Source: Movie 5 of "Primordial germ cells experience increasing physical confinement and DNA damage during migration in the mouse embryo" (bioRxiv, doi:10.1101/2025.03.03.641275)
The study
The authors image primordial germ cells (PGCs, the precursors of sperm and eggs) in mouse embryos from E7.5 to E9.5, in fixed tissue and live, to study how they move and how the surrounding tissue affects them.

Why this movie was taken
It is part of the live imaging of PGCs around the hindgut endoderm and the neighbouring mesentery. It shows a cultured E9.5 hindgut explant; no drug is stated. Sox2-eGFP marks PGCs; mKate2-nls marks nuclei. Left panel: merge (Sox2-eGFP magenta, mKate2-nls cyan); middle: mKate2-nls; right: Sox2-eGFP. Time lapses were taken on a spinning disk confocal with a 25× objective and denoised. The clock runs from 00:00 to 03:00 (hh:mm) over 73 frames, about 2.5 min apart if evenly spaced. A scale bar is drawn; its length is not stated for the movie.

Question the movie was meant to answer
How do the shape and position of PGCs in and near the hindgut endoderm change over time?

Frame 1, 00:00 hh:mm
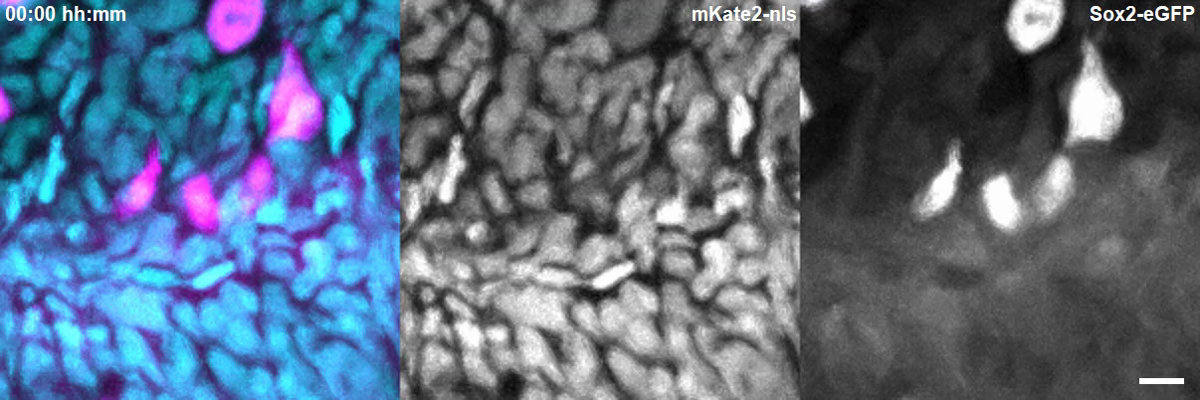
Primordial germ cells (PGCs) are being caught at the edge of the hindgut at about the stage when, as known from other work, they begin leaving its epithelium for the dorsal mesentery on their way to the future gonads (PMC12629596). They arise near the base of the allantois, enter the hindgut endoderm while it has little basement membrane, and must leave it at E9.5 once that layer has formed, which probably makes exit a tighter squeeze than entry (PMC12409985). Kit ligand and, later, CXCL12 support them. The movie asks how PGCs change shape and position here.

Sox2-eGFP picks out five well-visible PGCs, plus a sliver of another at the edge, among densely packed mKate2-nls somatic nuclei. Three PGCs lie just inside the margin of a tissue with brighter, partly flattened nuclei and a diffuse Sox2-eGFP haze. It is probably the endoderm, although no basement membrane or endoderm marker proves it. One of the three narrows into a process pointing out of that tissue, its neighbour is compact, and the third is dimmer. A larger teardrop-shaped PGC and a rounded one lie beyond the margin, probably in the mesentery. One frame cannot tell a leading protrusion from a trailing tail.

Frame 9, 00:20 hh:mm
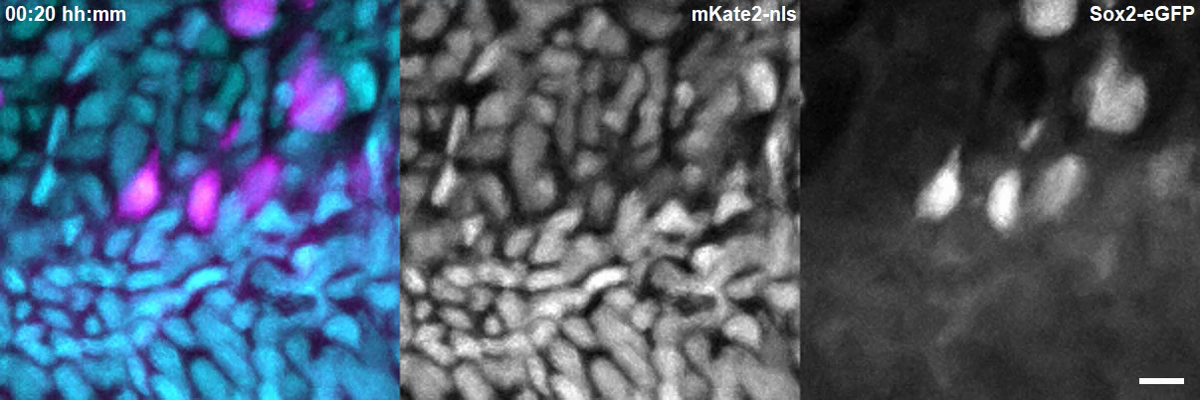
The middle boundary PGC sends a thin process out of the dense, probably endodermal tissue. At 00:12 a fine point leaves its outward end, and by 00:15 a continuous neck carries a brighter tip past the margin, most of a cell width into the darker tissue beyond. The neck then fades, so that by 00:17–00:20 the far end looks like a separate piece. The body stays inside the dense tissue. Somatic nuclei change only gradually over these steps, so real growth fits better than a jump in focus. Long protrusions into the mesentery are known in PGCs still in the endoderm (PMC12409985).

The left boundary PGC keeps a sharp point facing the same way. The teardrop PGC beyond the margin loses its long taper and broadens, as expected if its cortex pulls in an extension, although two overlapping cells could also produce this outline. Its body shifts with the bright somatic nucleus beside it, so tissue may be carrying it.

One elongated somatic nucleus develops a narrow waist, either squeezing through a tight gap or overlapping another nucleus.

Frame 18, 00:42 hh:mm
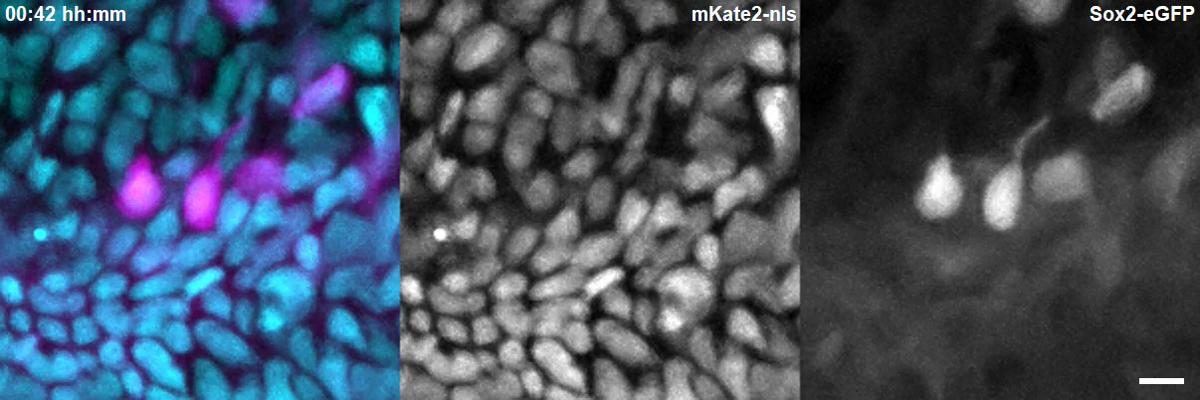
The middle boundary PGC stabilises its long, thin process while its body stays inside the dense tissue. The separate-looking piece rejoins it through a visible neck by 00:22–00:27, so it was the far end of the same process. By 00:42 the PGC has one bent process nearly as long as its body. Its tip has gained only about half a cell width since 00:15, so most of the reach was made early and has since been held. A lasting protrusion that points out of the tissue fits a cell probing or anchoring along an exit path better than a tethered tail, but the body has not yet followed. Meanwhile, the PGC to its left extends its point by 00:30, then shortens it and rounds up, consistent with cortical contraction.

The former teardrop PGC resolves into a bright, tilted body and a dimmer Sox2-eGFP area behind it, probably two overlapping PGCs.

The waisted somatic nucleus separates into two bodies, which weakens my squeezing interpretation and favours two overlapping nuclei. Nearby, a small, very bright mKate2-nls body appears by 00:27 and persists, probably condensed chromatin from a dying cell.

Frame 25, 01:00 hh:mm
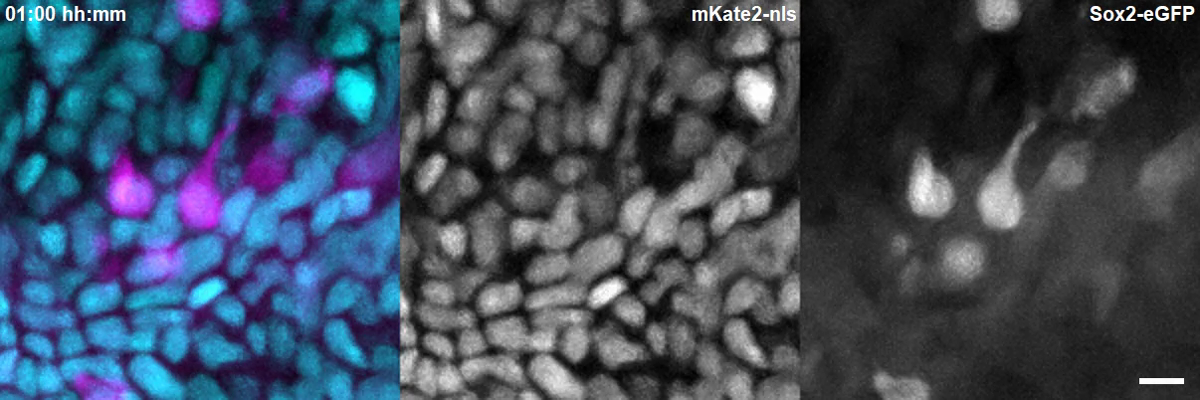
The PGCs keep reshaping without clear travel. The middle boundary PGC widens the base of its long process while the body becomes rounder, so the two merge into a smooth taper. The tip hardly advances, so cytoplasm may be entering an anchored extension, though the process may also lie better in focus. Its left neighbour, which had been rounding up, pushes out a broad, blunt lobe from its pointed side by 00:55. This resembles pressure-driven blebbing, described in other migrating germ cells, but without a membrane or actin marker that is a guess.

The right boundary PGC and the former teardrop PGC dim. Meanwhile, a rounded Sox2-eGFP cell brightens below the boundary from about 00:50, and another appears at the lower edge by 00:57. Somatic nuclei change across the same region, so tissue movement through the focal plane explains these arrivals and losses better than rapid migration. A small Sox2-eGFP body seen from 00:45 breaks into dim specks, possibly PGC debris or a process leaving focus. The condensed mKate2-nls body vanishes between 00:55 and 00:57, too ambiguous to call clearance.

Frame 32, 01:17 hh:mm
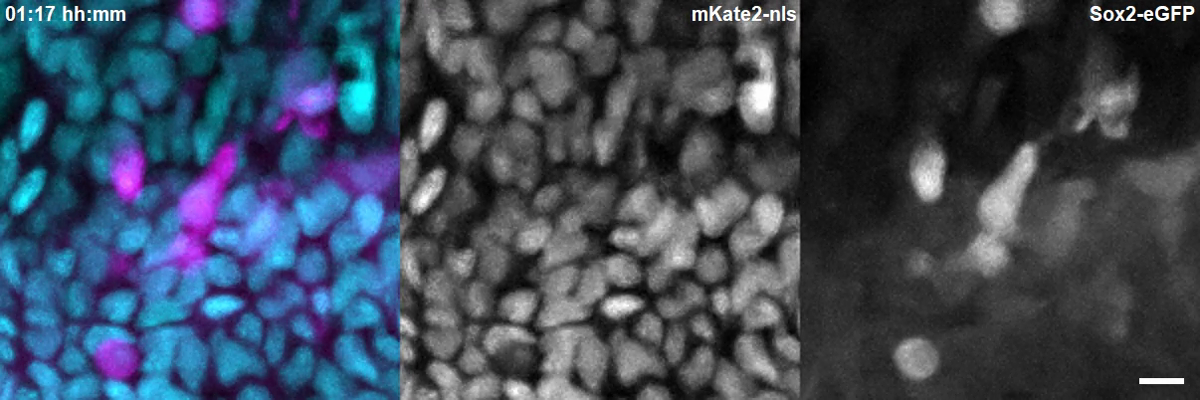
The middle boundary PGC is shifting its contents into its long process, which supports the earlier guess. From about 01:10 the thin neck thickens while the rear narrows, and by 01:17 a club-shaped body fills the lower part of the process. The thin tip shortens or fades, so the volume moves forward without the tip advancing. Rear actomyosin contraction could do this, though focus shift may contribute.

The rounded PGC below shifts toward its base until the two signals meet by 01:15–01:17. Nearby somatic nuclei drift partly the same way, and contact could be mere overlap.

To the left, the PGC withdraws its blunt lobe by 01:10, after roughly 15 minutes, showing that the bulge is reversible but not that it is a bleb. The former teardrop PGC, back in focus, adds a second protrusion beside its first, both pointing toward the boundary. The lower-edge PGC becomes spherical; mitotic rounding is possible, but no division is visible.

The small body called possible debris brightens again at 01:02, which favours focus change over break-up.

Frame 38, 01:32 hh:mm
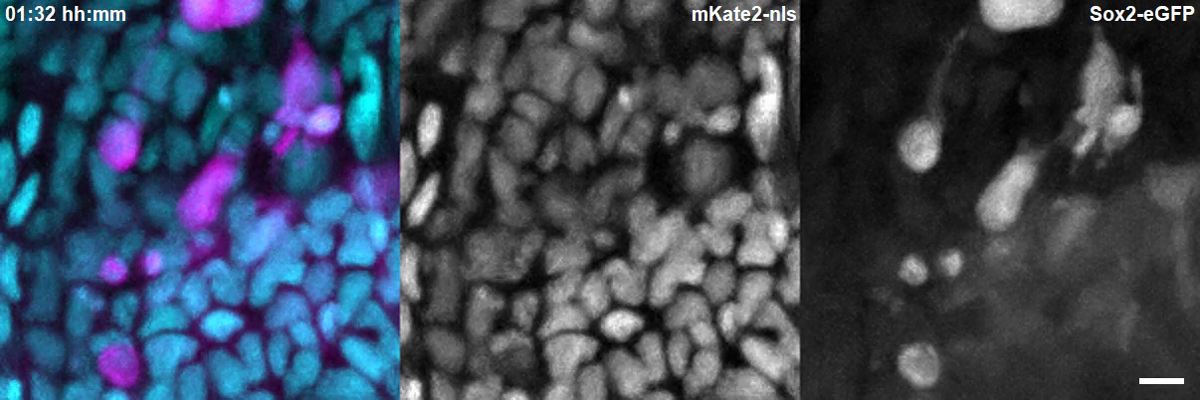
The middle boundary PGC is working its body out of the dense tissue behind a protrusion that has become as broad as the cell front. The thin tip is absorbed into a stout club, and by 01:25–01:32 the club's forward half lies beyond the margin of the bright, Sox2-eGFP-hazy tissue. The club scarcely shifts in the field, but a bright nucleus deep in that tissue recedes by roughly half a cell width after 01:17. Widening of a long protrusion before the body leaves is the sequence described for PGCs at this stage (PMC12409985). The changing plane makes the exact step uncertain.

The left boundary PGC draws in its lower end, becomes nearly round and moves outward by about half its length. By 01:32 a long, thin process points the same way. It appears in one frame as nuclei change across the field, so focus probably revealed it rather than fast growth.

The PGC touching the middle cell's base separates by 01:25 and fades, so contact was brief or mere overlap. Nearby, two small, round Sox2-eGFP bodies sharpen, at least one overlapping mKate2, perhaps apoptotic PGC fragments or cell tips. The lower-edge PGC stays round without dividing.

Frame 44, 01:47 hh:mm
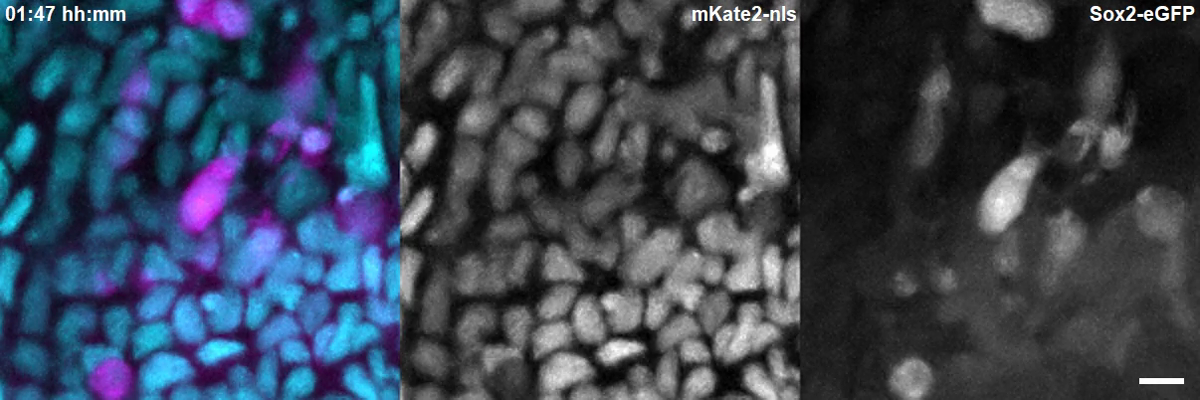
The middle PGC keeps emerging from the dense tissue. Its field position is steady, but the tissue margin has slipped back along the cell so that only about the rear quarter still overlaps it, and a bright nucleus deeper in that tissue moves steadily away. The cell is therefore moving relative to the endoderm-like tissue, whichever of the two is doing the travelling. It does so with a full rear and a tapered front; no thin leading process is left.

The left PGC changes from a round body with a long process to a spindle between 01:35 and 01:42, as the process thickens and brightens and the round body shrinks. It may be pouring its contents forward along the process, with rear contraction as a possible driver. By 01:47 the spindle has dimmed into a brighter knob and a fainter column, so loss of focus could explain part of this.

The tilted PGC to the right dims but keeps its forked protrusions. A rounded, faint Sox2-eGFP cell becomes clearer at the margin, while the two small bodies fade, as focus shift would allow. The lower-edge PGC has not divided after about 30 minutes round, weakening the mitotic idea.

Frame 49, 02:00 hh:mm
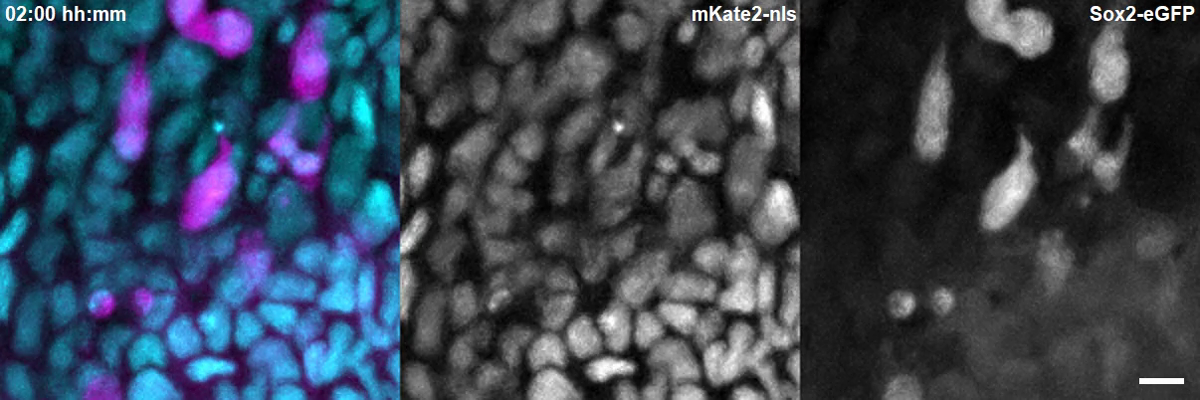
The middle PGC clears the dense tissue. Around 01:57–02:00 its rear passes the margin of the bright nuclei and Sox2-eGFP haze, about 1¾ hours after its first thin process crossed there. This is probably its exit from the hindgut endoderm. It sits still in the field, but tissue behind it and nuclei ahead of it both slide rearward, so the cell is advancing past its new neighbours as well as parting from the old ones. It also sharpens its blunt front into a narrow tip from about 01:50, a new protrusion made as the rear comes free.

The left PGC stays a dim column until 01:57, then brightens at 02:00 with most of its volume at the rear. My reading that it poured its contents forward therefore looks too strong; nuclei change across the field in this step, showing a focal jump.

The forked PGC resolves into an upper spindle and a lower lobed cell beside compact mKate2 bodies, raising the possibility that the lower one is dying. A bright mKate2 speck lies near the middle PGC's tip. The two small lower Sox2-eGFP bodies and the still-round PGC recede with the dense tissue, as passively carried objects would.

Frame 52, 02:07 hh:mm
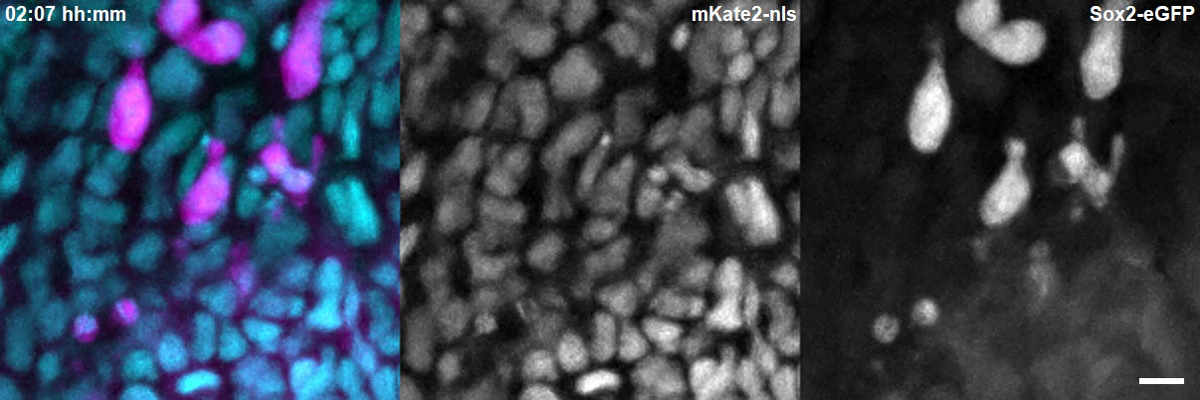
The middle PGC moves on from the tissue it left, opening a gap of more than half a cell width behind its rear by 02:07. Its field position is unchanged, while the dense tissue, nuclei ahead of it and the bright mKate2 speck beside its tip shift rearward. The planes match closely after 02:02, so the separation is not just a focal jump. Its narrow tip gains a small terminal knob by 02:05–02:07, behind which the process is constricted. Neighbours or contracting cortex could squeeze the neck, or the knob may be an inflating bulge.

The left PGC changes from a spindle at 02:02 to a fuller teardrop with a short neck by 02:07, its rear edging forward slightly even in the field. It is therefore travelling relative to the tissue too. Rear contraction is a likely driver, but actin and myosin are unlabelled.

The adjacent lobed cell stays clustered beside small nuclear bodies, still suggesting a fragmenting PGC. Two separate round Sox2-eGFP bodies drift with the dense lower tissue, as passive debris or small cell sections would. The mKate2 speck dims, weakening its value as evidence of death.

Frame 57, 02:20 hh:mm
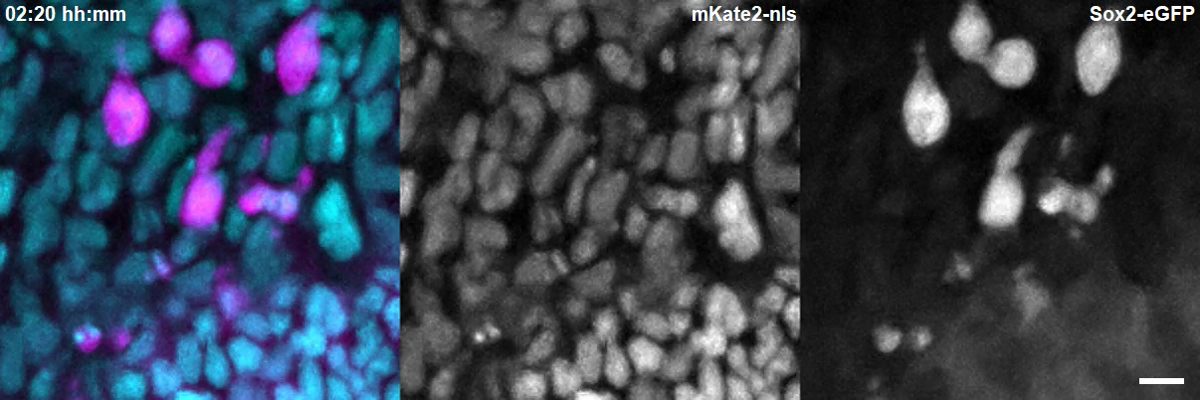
The middle PGC, now in the looser, probably mesenteric tissue, extends its front again while continuing to move. Its knobbed tip lengthens by roughly a third of the body between 02:10 and 02:12, then stops, and by 02:20 the process has thinned behind a sharp shoulder. mKate2 overlap stays mainly in the rounded rear and is low in the process, so this is mostly cytoplasmic extension ahead of the nucleus. Neighbouring nuclei slide rearward along the cell by about a third of its width, and the mKate2 speck that was near its tip now lies beside the shoulder. The gap to the dense tissue roughly doubles. Protrusion therefore accompanies forward travel, though actin-driven growth and pressure-driven outflow cannot be separated here.

The left PGC rounds its rear behind a faint process, and the two touching PGCs ahead become distinct spheres joined by a narrow bridge, either contact or a shared process.

The suspected dying PGC shifts its nucleus-free lobe sideways as its mKate2 bodies line up into one dumbbell. That fits apoptotic blebbing, but also a live cell with a constricted nucleus. One lower Sox2-eGFP body gains bright mKate2 specks at 02:20, suggesting condensed chromatin.

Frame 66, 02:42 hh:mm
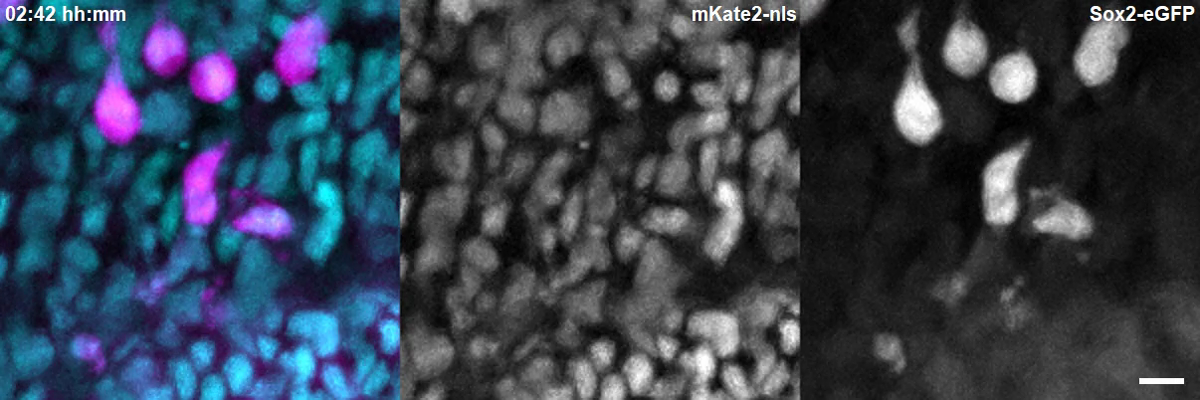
The middle PGC repeats its protrusion cycle while it keeps moving. It lengthens into a thin, curved taper between 02:30 and 02:40, then loses most of that tip by 02:42. Nuclei look continuous across that last step, so retraction fits better than loss of focus. The earlier shoulder fills out and the cell becomes a thicker column, as if cytoplasm moves forward. Nuclei along its flank slip back by about half a cell width over this interval, so the body advances past them despite its fixed place in the field.

The PGC I suspected of fragmenting consolidates. Its side lobes shrink or leave the plane, and its dumbbell nucleus becomes one elongated mKate2 body inside a spindle-shaped cell by 02:40. A live PGC retracting protrusions now fits better than apoptosis, so I withdraw that leaning. The small lower body keeps its bright mKate2 specks until about 02:40 and remains the better death candidate.

The two touching PGCs separate by 02:30, favouring transient contact. The left PGC's process gains a distant swelling while its body holds its lead over the middle cell. A bright somatic nucleus narrows and bends; a plane change at 02:32 may contribute.

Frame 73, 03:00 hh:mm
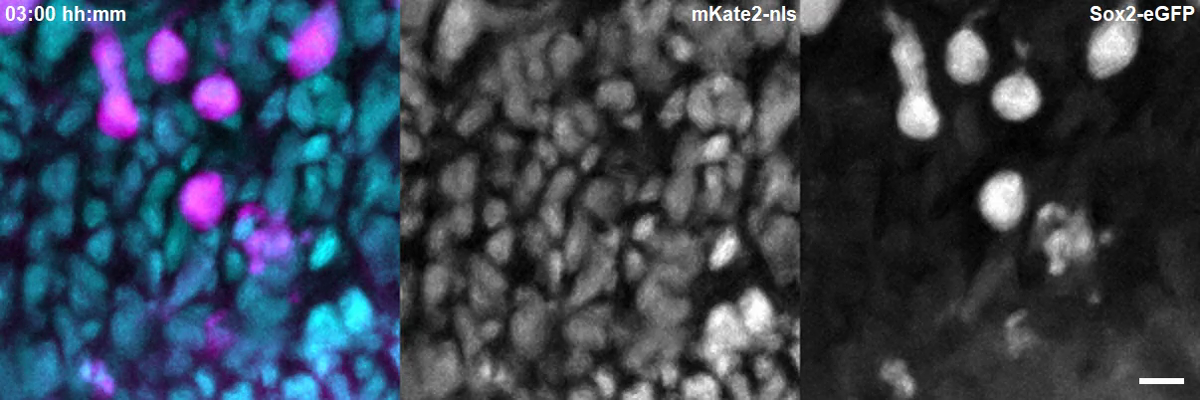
The middle PGC ends the movie rounded up in the tissue it entered. Its taper stays sharp until 02:50, then disappears by 02:55, leaving a compact, nearly oval body, as expected if its cortex contracts around the whole cell. Nuclei beside it slip back by another half a cell width, and its rear now lies about two cell diameters from the dense tissue in which it began. The left PGC does the opposite: its thin process thickens and brightens from 02:45 until body and process form a dumbbell. Cytoplasm is probably flowing forward again, though focus could contribute.

The neighbour I had judged alive sprouts lobes from 02:45 and by 02:57–03:00 becomes a dimmer, lobed cluster with diffuse nuclear mKate2, beside a compact mKate2 body partly rimmed by Sox2-eGFP. My withdrawal of death was premature; fragmentation is again the better reading, although a blebbing mitotic cell is possible without a death marker.

Over three hours, the middle PGC has put a thin process out of the dense tissue, widened it, brought its body through and moved on. Its cycles of protrusion and rounding therefore belong to a migrating cell, not one reshaping in place.

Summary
The middle PGC leaves the dense, bright-nucleus tissue, probably the hindgut endoderm. It extends a thin process across the margin at 00:12–00:15 and holds it for nearly an hour while the body stays inside. The process widens from about 01:07–01:10 into a club by 01:17–01:32, and the body then emerges, its rear clearing the margin around 01:57–02:00. Afterwards the PGC keeps moving while it protrudes and retracts: it sharpens from 01:50, lengthens at 02:10–02:12 and 02:30–02:40, and rounds by 02:55. The left PGC also moves outward. Actin and myosin are unlabelled, so the drivers are inferred. A neighbouring PGC becomes a lobed cluster by 02:57–03:00, probably breaking up.

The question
The movie largely answers it. Shape runs from compact body, to body with thin process, to club, then to repeated tapers and rounding. Position changes too, although the middle PGC stays central in the field. Its rear begins more than a body length inside the margin and ends about two cell diameters outside it. A nucleus deep in the dense tissue recedes by about two cell widths between 01:20 and 02:07, and nuclei flanking the PGC slide back by more than a cell width between 02:07 and 03:00. Because the cell gains on tissue both behind and beside it, migration fits better than flow of the gut alone. A companion movie of the same explant shares cells with this one; their offset changes by about two cell diameters, so at least one view was re-centred. Abrupt plane changes near 01:02, 01:25–01:32, 02:00, 02:32 and 02:45 blur individual steps. Without a basement membrane or endoderm marker, the boundary's identity is inferred.

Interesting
First, the protrusion crosses about 1¾ hours before the rear does, and widens in between. The thin process may find or open a gap that the cell then enlarges; its function is not known (PMC12409985). Confidence in the order is high and in the mechanism low; laminin and myosin reporters with protease inhibition would test it.

Second, the PGC keeps cycling its front after exit, while its left neighbour does the opposite at 02:55–03:00. Protrusion may be timed cell by cell rather than by a shared cue. I am moderately confident; 3D tracking with a membrane reporter would test it.

Third, the lobed PGC consolidates by 02:40, then breaks into lobes from 02:45, and the companion movie shows another PGC breaking up near the same margin. Mechanical rupture, loss of the Kit ligand niche, which can cause PGC apoptosis (PMC3188585), or imaging stress could explain it. I think break-up is likely but its cause is unknown; a live caspase reporter, Kit ligand addition and unilluminated controls would help.

